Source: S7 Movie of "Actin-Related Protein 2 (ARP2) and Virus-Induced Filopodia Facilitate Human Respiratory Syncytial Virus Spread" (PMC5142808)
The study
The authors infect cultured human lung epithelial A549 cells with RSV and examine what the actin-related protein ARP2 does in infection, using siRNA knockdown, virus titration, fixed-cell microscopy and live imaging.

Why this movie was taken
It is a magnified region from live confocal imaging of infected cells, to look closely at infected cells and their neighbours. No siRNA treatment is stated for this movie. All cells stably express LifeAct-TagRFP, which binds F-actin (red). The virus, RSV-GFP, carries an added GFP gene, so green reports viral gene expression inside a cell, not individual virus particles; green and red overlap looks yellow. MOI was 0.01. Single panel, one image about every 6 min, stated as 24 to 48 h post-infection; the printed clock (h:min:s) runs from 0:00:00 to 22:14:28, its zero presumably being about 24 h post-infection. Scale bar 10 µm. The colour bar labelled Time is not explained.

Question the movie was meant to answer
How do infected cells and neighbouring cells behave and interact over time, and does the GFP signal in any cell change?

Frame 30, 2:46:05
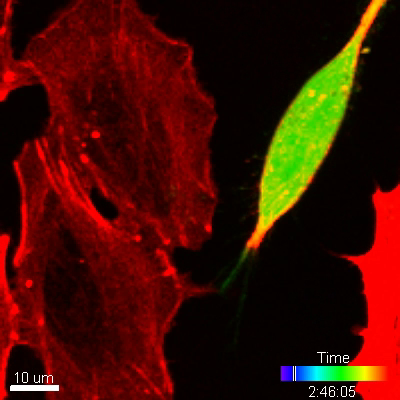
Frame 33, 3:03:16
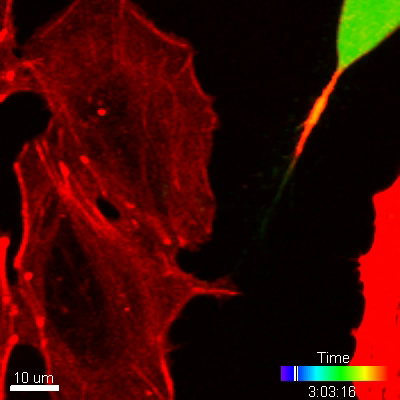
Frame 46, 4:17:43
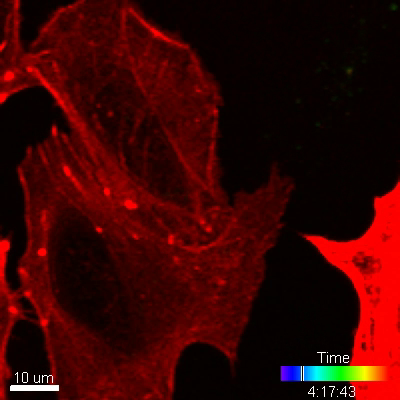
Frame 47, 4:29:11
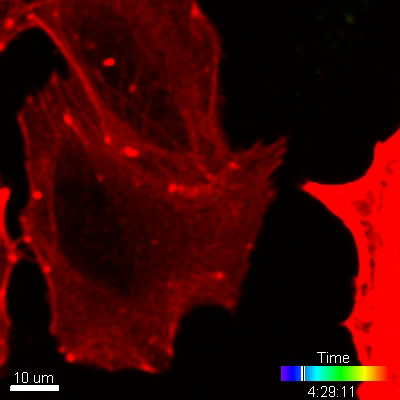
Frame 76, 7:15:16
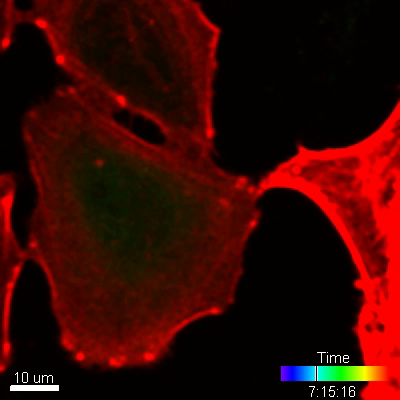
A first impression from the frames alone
Both cells touched by the first infected cell turn GFP-positive, but the order and interval do not match the filmed contacts. Seen: the infected cell's flank and filopodia touch the upper cell first (from about 0:17, bridges by 1:49) and the lower cell later (2:11 to 2:57). Diffuse GFP rises in the lower cell first (about 5:10), then in the upper cell (about 5:50). Inference: filopodial delivery on film is a poor explanation for the lower cell, because only about 3 h separate contact from GFP. Infection before filming from one shared source fits better. If such fast onset really followed contact, it could mean a large delivered dose or transfer of pre-formed viral machinery or GFP rather than ordinary entry by single virions. A movie that looks like filopodial spread may therefore be recording earlier events.

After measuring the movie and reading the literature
Neighbour glows too soon after filmed virus contact
In a movie shown as RSV spreading by thin cell protrusions, one neighbour (1 of 2) starts making viral GFP only about 2.6 to 3.1 hours after its first filmed touch, and ahead of the cell that visibly received green specks, so it may well have been infected before filming began.

The decisive tests are missing: nobody blocked entry at film start, the minimum entry-to-GFP delay on this microscope is unknown, and the hours before filming are unseen. What follows is timing in one donor and two neighbours, with four further conversions for comparison.

S7 is presented as filopodia-driven RSV spread. A bright GFP-positive donor crawls past two red cells, touches both and leaves; 2 of 2 turn green. The lower cell leaves baseline at 4:52 and clearly at 5:21; the upper at 5:26 and 6:01. The later times are safer, because a spliced frame with a focus change also nudges a red control cell upward by a fraction of a grey level. After that the control stays flat while both cells rise 15- to 35-fold. The signal is diffuse, strongest around the nucleus and weakest at the contacted edge, so it is being made inside.

The donor touches the upper cell at film start and first bridges to the lower cell at about 2:12-2:23. The interval is therefore 2.6-3.1 h for the lower cell and at least 5.3 h for the upper. From about 2:00 green specks are seen on or in the upper cell only. Whether they are virus is untested, but the cell that visibly received material was the slower one.

Across S7, S5 and S12 I timed six conversions. One, in S5, was under way before any filmed contact. One, the S7 lower cell, took under 4 h. The other four, at roughly 4-5 (or 7.5-8 from first near-contact), 5.3 or more, 8 and 10-11 h, are compatible with filmed contact. That count speaks against any general claim that filmed contacts are irrelevant.

The paper's Fig 4B calibrates the clock: at MOI 5 about 7% of cells are GFP-positive at 6 h and 30% at 12 h. About 3 h would be exceptional; 5-6 h is the fast tail. I therefore favour infection before filming for the lower cell (about 70%) and leave the upper near even (about 50%). The reversed order, seen in one pair, proves little.

This does not refute filopodial spread. Fig 8 shows virions on filopodia at a neighbour, and contacts before filming may have used the same route. The narrow conclusion is that S7 cannot date transmission to the bridges it shows. Earlier expression after multi-particle cell-to-cell transfer is known for HIV and stays a minority possibility here. What is new is only the measured intervals for this RSV movie.

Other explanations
1. Filmed contact infected the cell, perhaps with a multi-particle dose. Upper about 45%; lower about 20%. For: at least 5.3 h (upper) is within the fast tail of Fig 4B; S12 is 4-5 h. Against for the lower: about 3 h must cover entry, transcription, translation and GFP maturation.
2. Transfer of pre-formed viral RNPs through bridges: about 5%. Would give speed; visible cargo went to the later cell. No marker tests it.
3. Passive GFP transfer as the cause of the sustained rise: below 3%. The signal keeps rising long after the donor left and is lowest at the contacted edge. It may explain the specks, whose nature is untested.
4. Splice, focus or display artefact as the whole rise: below 3%; but it contributes to the first step, since the control disc moves by about 0.7 grey levels too.
5. Independent late expression from the original inoculum: not separable from pre-film infection by the donor; two adjacent independent events are less likely at MOI 0.01 (inference).

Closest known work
Nearest opened: PMC5094736 (passages): HIV cell-to-cell spread gives earlier viral gene expression (19% and 35%) through multiple infections per cell, with a controlled two-hour transmission window. Same question, different virus; it has the controls and statistics this movie lacks.
PMC5142808 (source, opened in passages and two figures): same movie, read as filopodia-driven spread; no interval analysis.
PMC8781601 (passages): review repeating filopodial RSV spread; no intervals in the passages read.
PMC11911548 (passages): RSV entry assayed at about 2-3 h and GFP at 16 h; no minimum GFP delay in passages read.
PMC6695199 (one passage): RSV-GFP time-of-addition in A549, GFP read at 24 h.
PMC5805318 (passages): modelled RSV eclipse phase, not GFP onset.
PMC4984635 (not opened, abstract only): VSV spread from single infected cells.
What is left as new: the measured contact-to-GFP times for this RSV movie, and that they do not date transmission to the filmed bridges.

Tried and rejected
Duplicate frames: none. 5-SD onset as the sole criterion: rejected, since the red control disc also crosses its 5-SD line after the splice; fixed levels given instead. Right-hand S7 cell as a lasting negative control: rejected, it rises from about 1.2 to 5.2 late in the movie while its red falls, a probable third conversion. A check's empty-background box: crossed by the donor in frames 5-30, not used. Automated spot counts: noisy. S5 pre-contact trace: hand-placed disc, noisy after frame 17 (10-20); only frames 1-13 used. S12 as proof of a 4-5 h delay: rejected because of earlier near-contacts.

